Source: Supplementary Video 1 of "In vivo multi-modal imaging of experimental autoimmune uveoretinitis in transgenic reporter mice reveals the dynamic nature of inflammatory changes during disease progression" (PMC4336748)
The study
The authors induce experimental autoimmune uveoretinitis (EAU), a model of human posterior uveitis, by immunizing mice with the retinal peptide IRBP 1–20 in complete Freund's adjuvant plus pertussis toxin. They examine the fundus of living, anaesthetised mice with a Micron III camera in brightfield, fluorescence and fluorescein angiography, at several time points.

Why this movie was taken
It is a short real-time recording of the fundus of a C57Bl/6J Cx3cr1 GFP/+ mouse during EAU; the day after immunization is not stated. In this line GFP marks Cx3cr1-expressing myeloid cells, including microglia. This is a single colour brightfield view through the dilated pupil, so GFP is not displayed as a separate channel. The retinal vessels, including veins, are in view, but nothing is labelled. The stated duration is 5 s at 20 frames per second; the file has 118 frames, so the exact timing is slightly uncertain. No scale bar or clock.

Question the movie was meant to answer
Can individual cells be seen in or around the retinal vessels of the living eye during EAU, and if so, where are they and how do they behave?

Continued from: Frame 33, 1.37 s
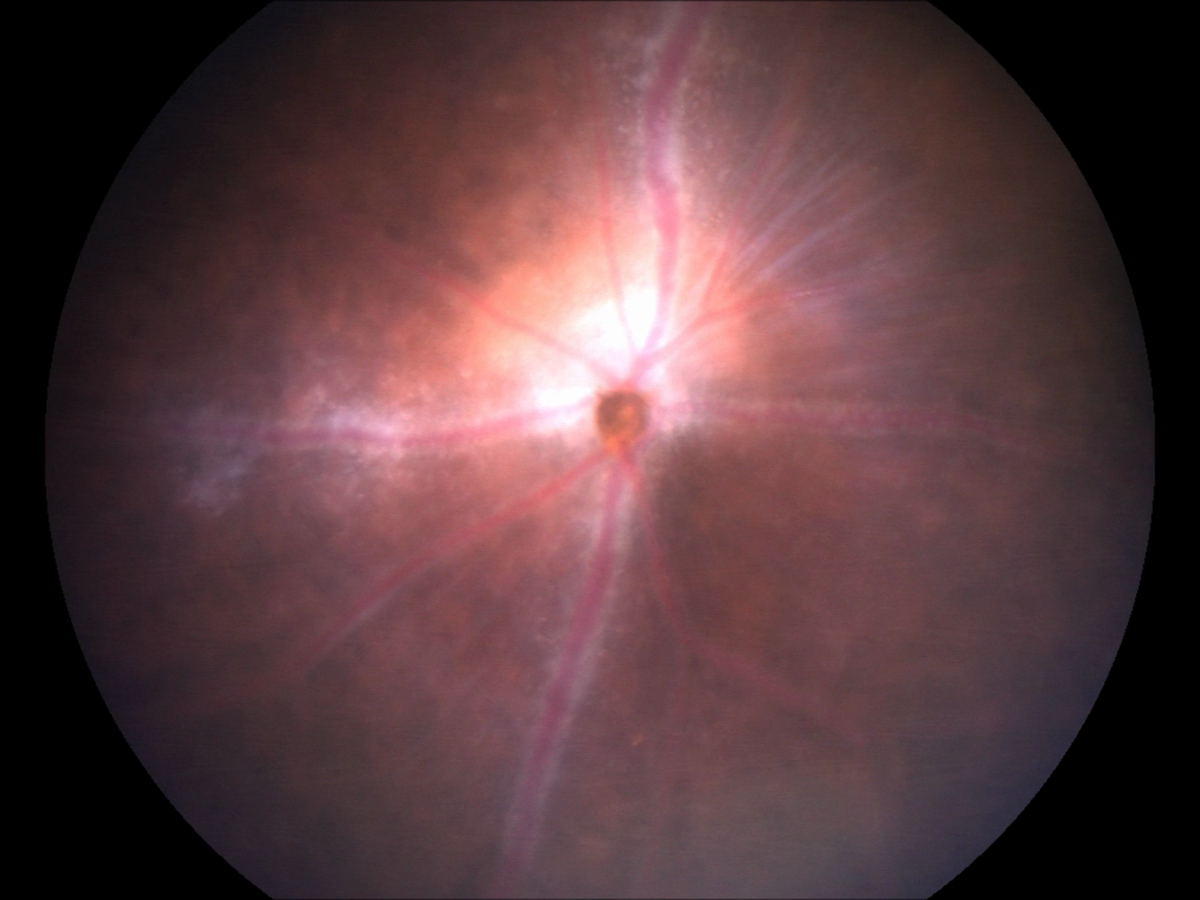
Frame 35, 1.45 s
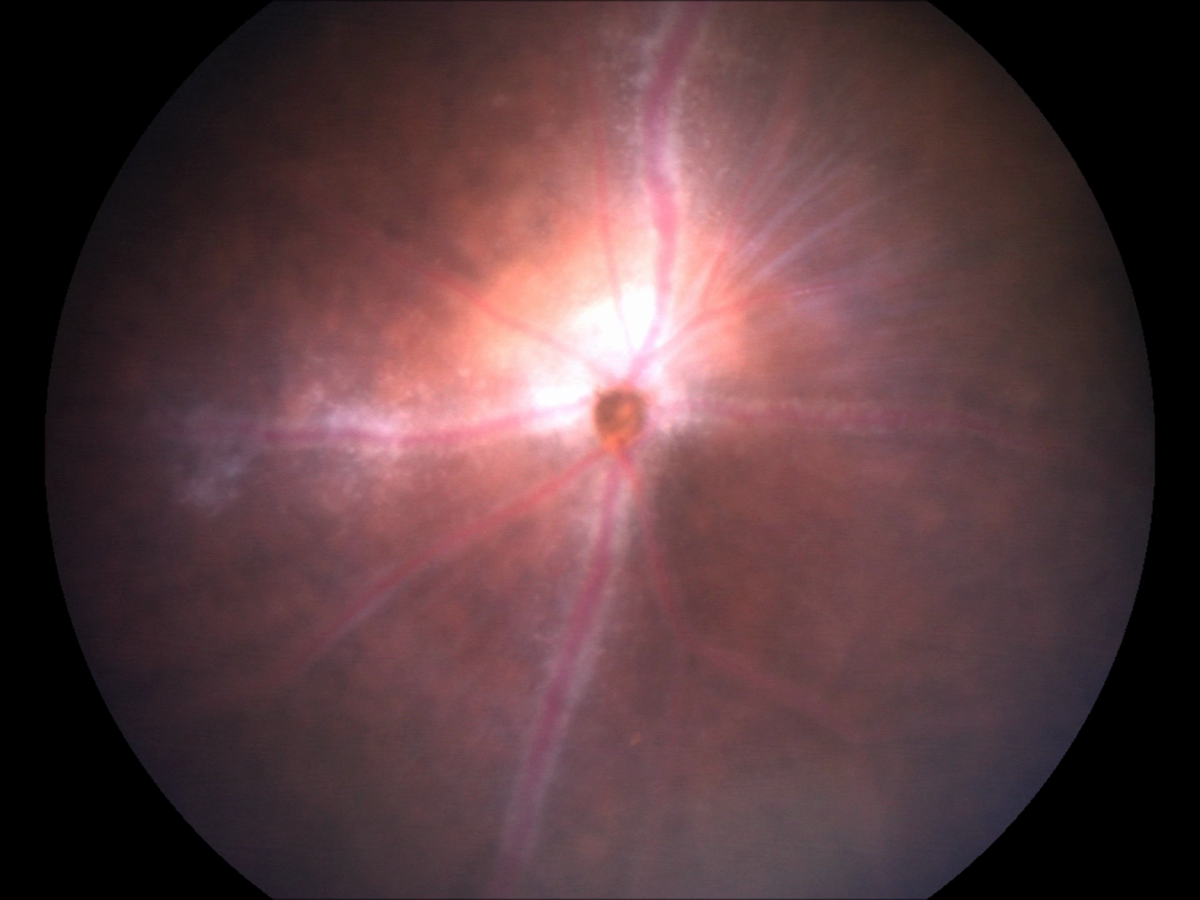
The inflamed retina shows little resolvable change over this 0.08 s, which is less than one heartbeat. The rolling cells in the veins would cover less than a tenth of the blood column's width in this time, so none can be followed here, and the cloudy patch moves only with the slight shift of the whole fundus. The probable arteries up and to the left and up and to the right of the disc soften, the falling phase of another arterial pulse.

Beside the vein above the disc, the grain thins into separate pale specks a short way into the tissue, and these keep their places relative to the vein, unlike the cells moving along its wall. This graded edge would fit extravasated leukocytes spreading from a venous exit site, but specks of protein or disturbed tissue could look the same. Even a fast-migrating leukocyte would move only a tiny fraction of its own width in this time, so the specks' stillness cannot show whether they are crawling cells.

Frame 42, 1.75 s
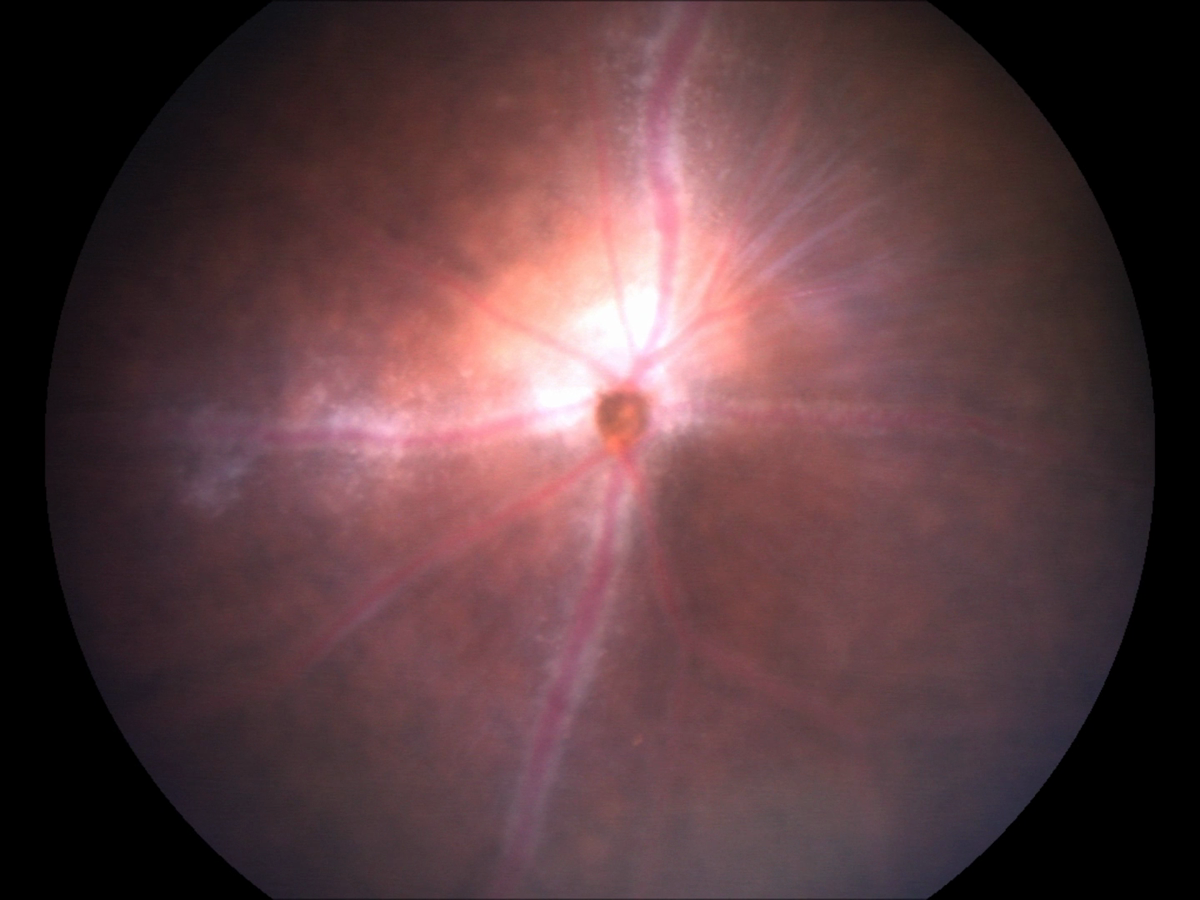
Leukocytes keep rolling through the inflamed veins over these 0.3 s, about one heartbeat. The pale specks in the margins and blood columns of the large veins move on toward the disc by about a third of a column width, against a background of specks in the nearby tissue and a cloudy patch that shift only with the whole fundus. The blood columns stay continuous.

The probable arteries recover from a faint phase near 1.48 s, dip again near 1.69 s and are regaining strength by 1.75 s. Those on both sides of the disc change together, as expected of a shared pressure pulse.

The two populations differ by orders of magnitude in speed. Cx3cr1-GFP cells seen moving in the perivascular space in EAU covered about 10 µm per minute (PMC5179567), so a crawling cell would move only about a micrometre even over the full 5 s. This recording can therefore reveal rolling cells, but it probably cannot separate crawling cells from stationary ones.

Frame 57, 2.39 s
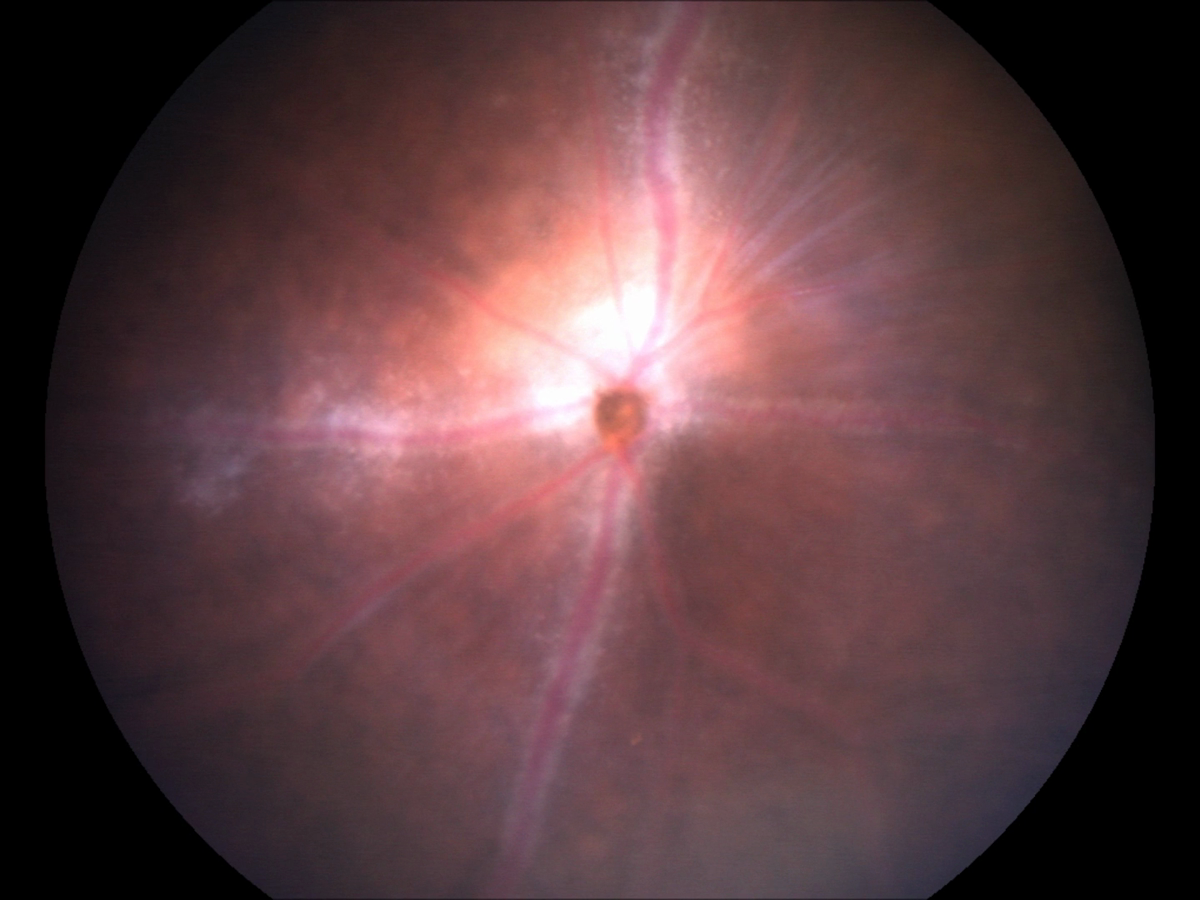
Leukocytes roll on along the inflamed veins over these 0.64 s, two to three heartbeats, each moving toward the disc by roughly a third to a half of a column width. One pale cell over the blood column of the vein below the disc behaves differently: it advances slowly at first, speeds up several-fold near 2.1 s, and is lost by about 2.3 s. Such a burst would fit a cell whose bonds to the endothelium give way so that the blood carries it off, although a passing faint cell could confuse the track. The specks in the tissue and the distant cloudy patch hold their places.

The probable arteries keep fading and recovering, with faint phases near 2.0 and 2.2 s, so the regular rhythm of about four beats a second continues.

The vein above the disc keeps a slight bend and uneven width where its margin is dense. Inflamed retinal veins often become tortuous and irregular in calibre, but this could be normal anatomy, or leukocytes partly veiling the blood column.

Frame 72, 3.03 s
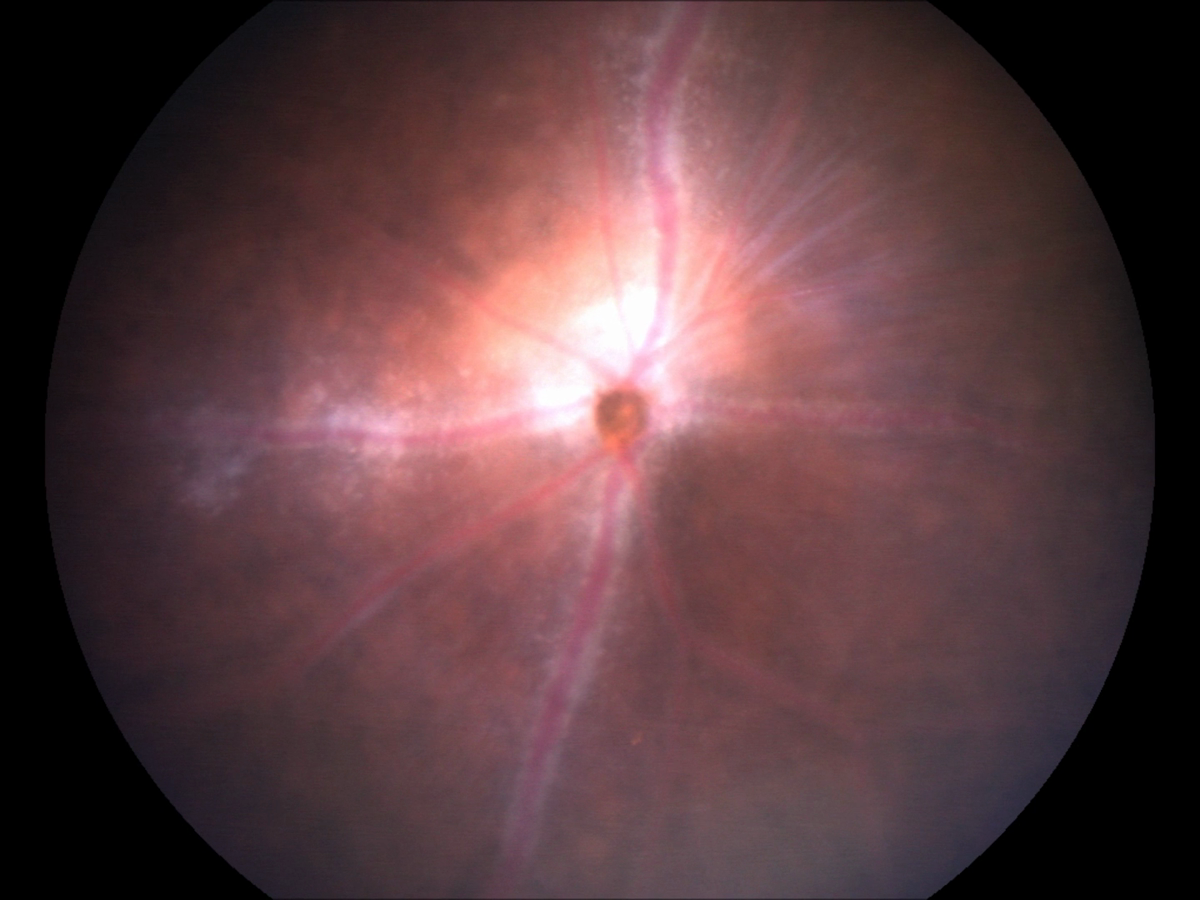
The stream of rolling leukocytes continues over these 0.64 s. Pale specks move toward the disc along the veins above, below and to the left of it, while the specks in the tissue beside the vein above and the distant cloudy patch hold their places. The probable arteries fade near 2.5, 2.75 and 3.03 s, so the difference between this frame and the last is a difference of pulse phase.

The infiltrate and the rolling are both uneven between veins. Dense pale margins line the veins above and below the disc, a broad patch surrounds part of the left vein, and a thinner, finely speckled margin lies along the right one. Cells in the left vein move at only about 0.4 column widths per second, against about 0.8 in the vein above, and more of its grains barely move. Slower rolling could mean stronger selectin or integrin binding there, or lower shear. Local differences in infiltrate would probably build over hours to days, so this recording shows their result, although it does show continuing recruitment traffic.

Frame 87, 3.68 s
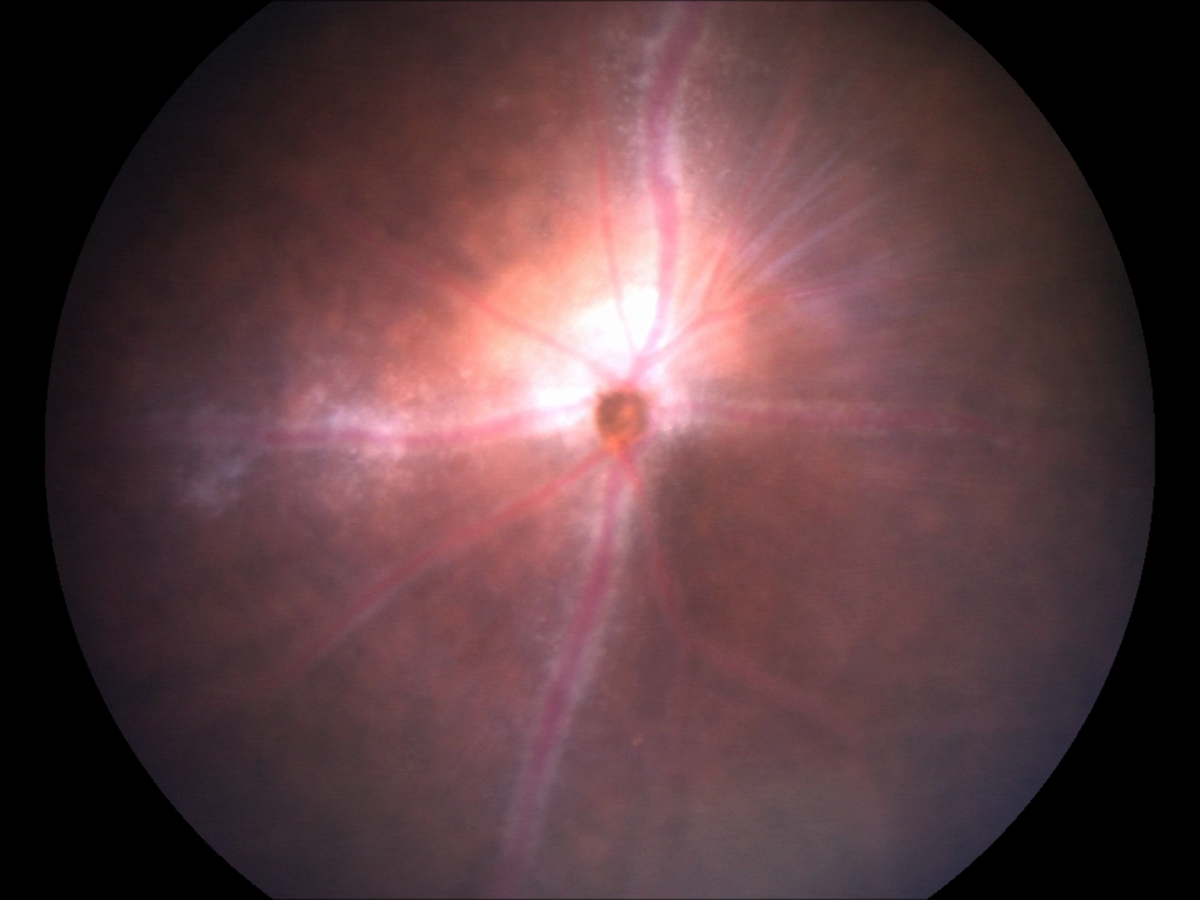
Leukocytes keep rolling toward the disc along the inflamed veins over these 0.65 s, by about a third to a half of a column width, whereas the specks beside the vein above the disc and the distant cloudy patch stay where they are. Rolling at this slow, continuing pace shows that the venous endothelium is still activated and still catching cells from the blood, so the inflammation is active and not just a residue of earlier infiltration.

The probable arteries pass through faint phases near 3.25 and 3.46 s and recover between them. Those running up and to the left and up and to the right of the disc are both easier to trace outward than at 3.03 s, while the large veins above and below change little. A shared, rhythmic arterial change of this kind is what a pressure pulse produces, by altering vessel filling or red-cell alignment. It shows continuing arterial perfusion, not a response of the inflamed tissue.

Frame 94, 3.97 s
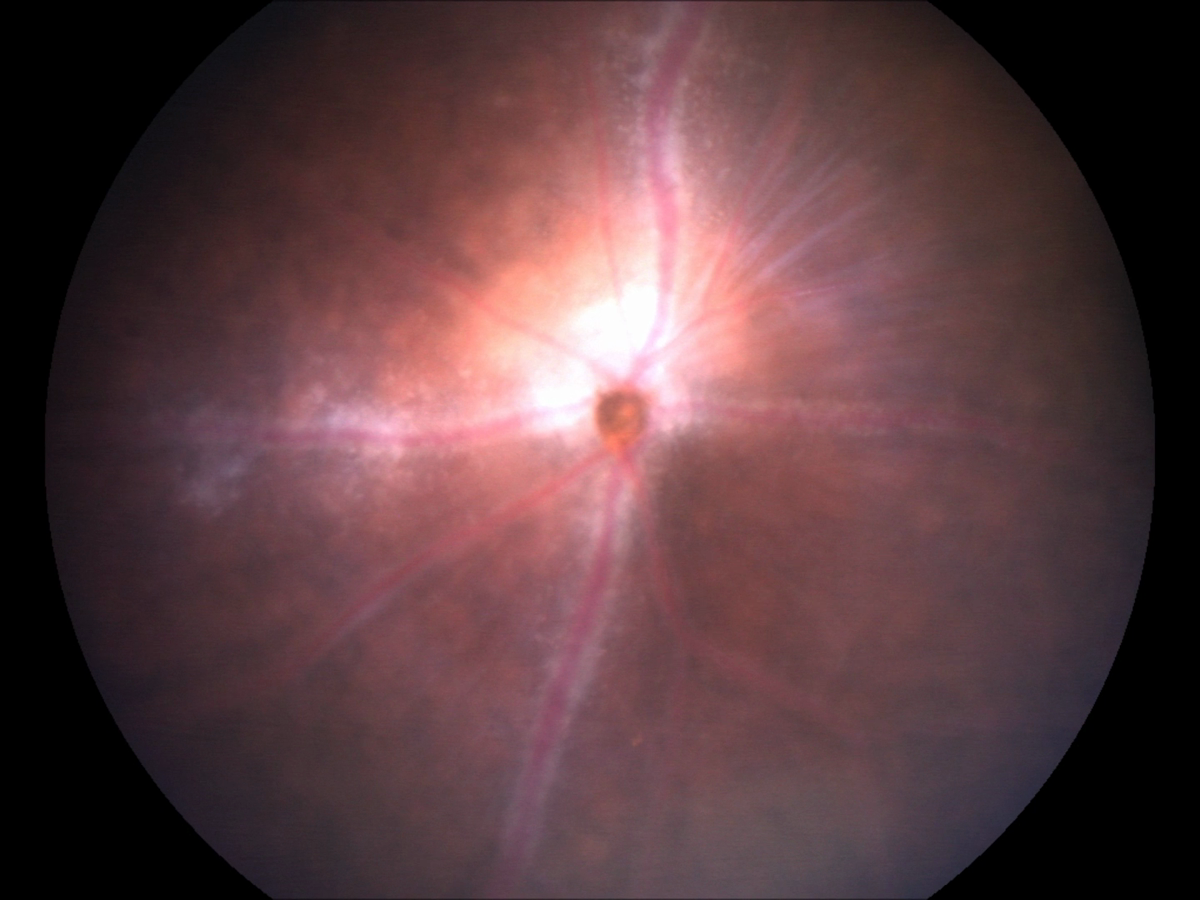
Leukocytes continue to roll in the veins over these 0.29 s, about one heartbeat, moving toward the disc by roughly a fifth of a column width. The specks in the tissue beside the vein above the disc and the cloudy patch around the left vein stay beside the same vessel stretches, as expected of cells or deposits outside the bloodstream.

The arteries running up and to the left and up and to the right of the disc lose clarity again, reversing the gain seen at 3.68 s. They dim briefly near 3.74 s, recover, and fade again by 3.97 s. These two faint phases, about a quarter-second apart, keep to the rhythm seen through the recording so far. The artery below and to the right stays clear near the disc, so the pulse does not show equally in all arteries. The quick recovery argues against lasting arterial occlusion.

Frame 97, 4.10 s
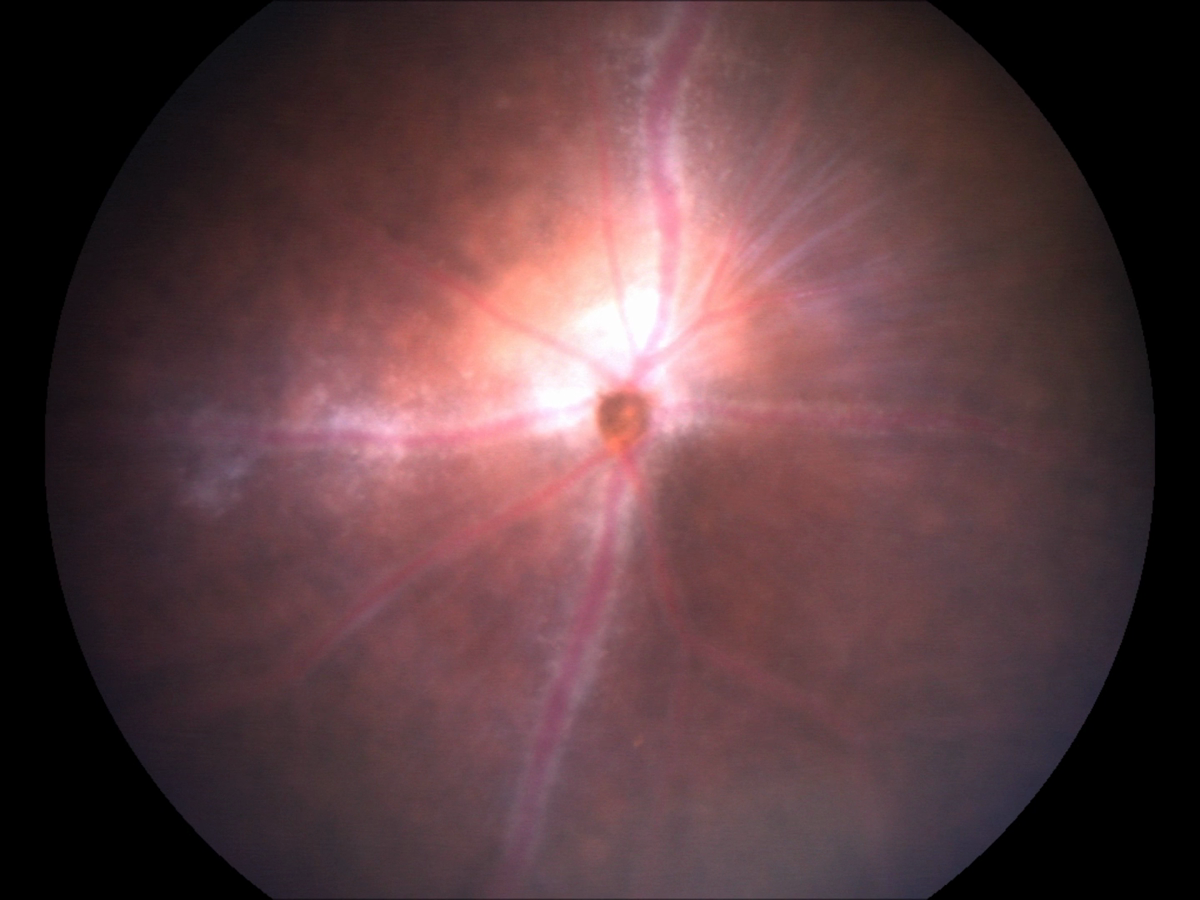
The probable arteries recover together over this 0.13 s, about half a heartbeat. The narrow artery crossing the glare just above the disc, nearly lost there at 3.97 s, is traceable through it one frame later and stays so. The arteries up and to the left and up and to the right of the disc also strengthen sharply in that single step, while the large veins above and below barely change. A rise this quick, followed in earlier beats by a slower fall, has the shape of an arterial pressure wave, as expected if each systole refills the arteries or reorders their red cells.

The cells rolling in the veins do not show a matching jump: 0.13 s is long enough for only about a tenth of a column width of movement, too little to follow one with confidence. The specks outside the veins and the cloudy patch hold their places.

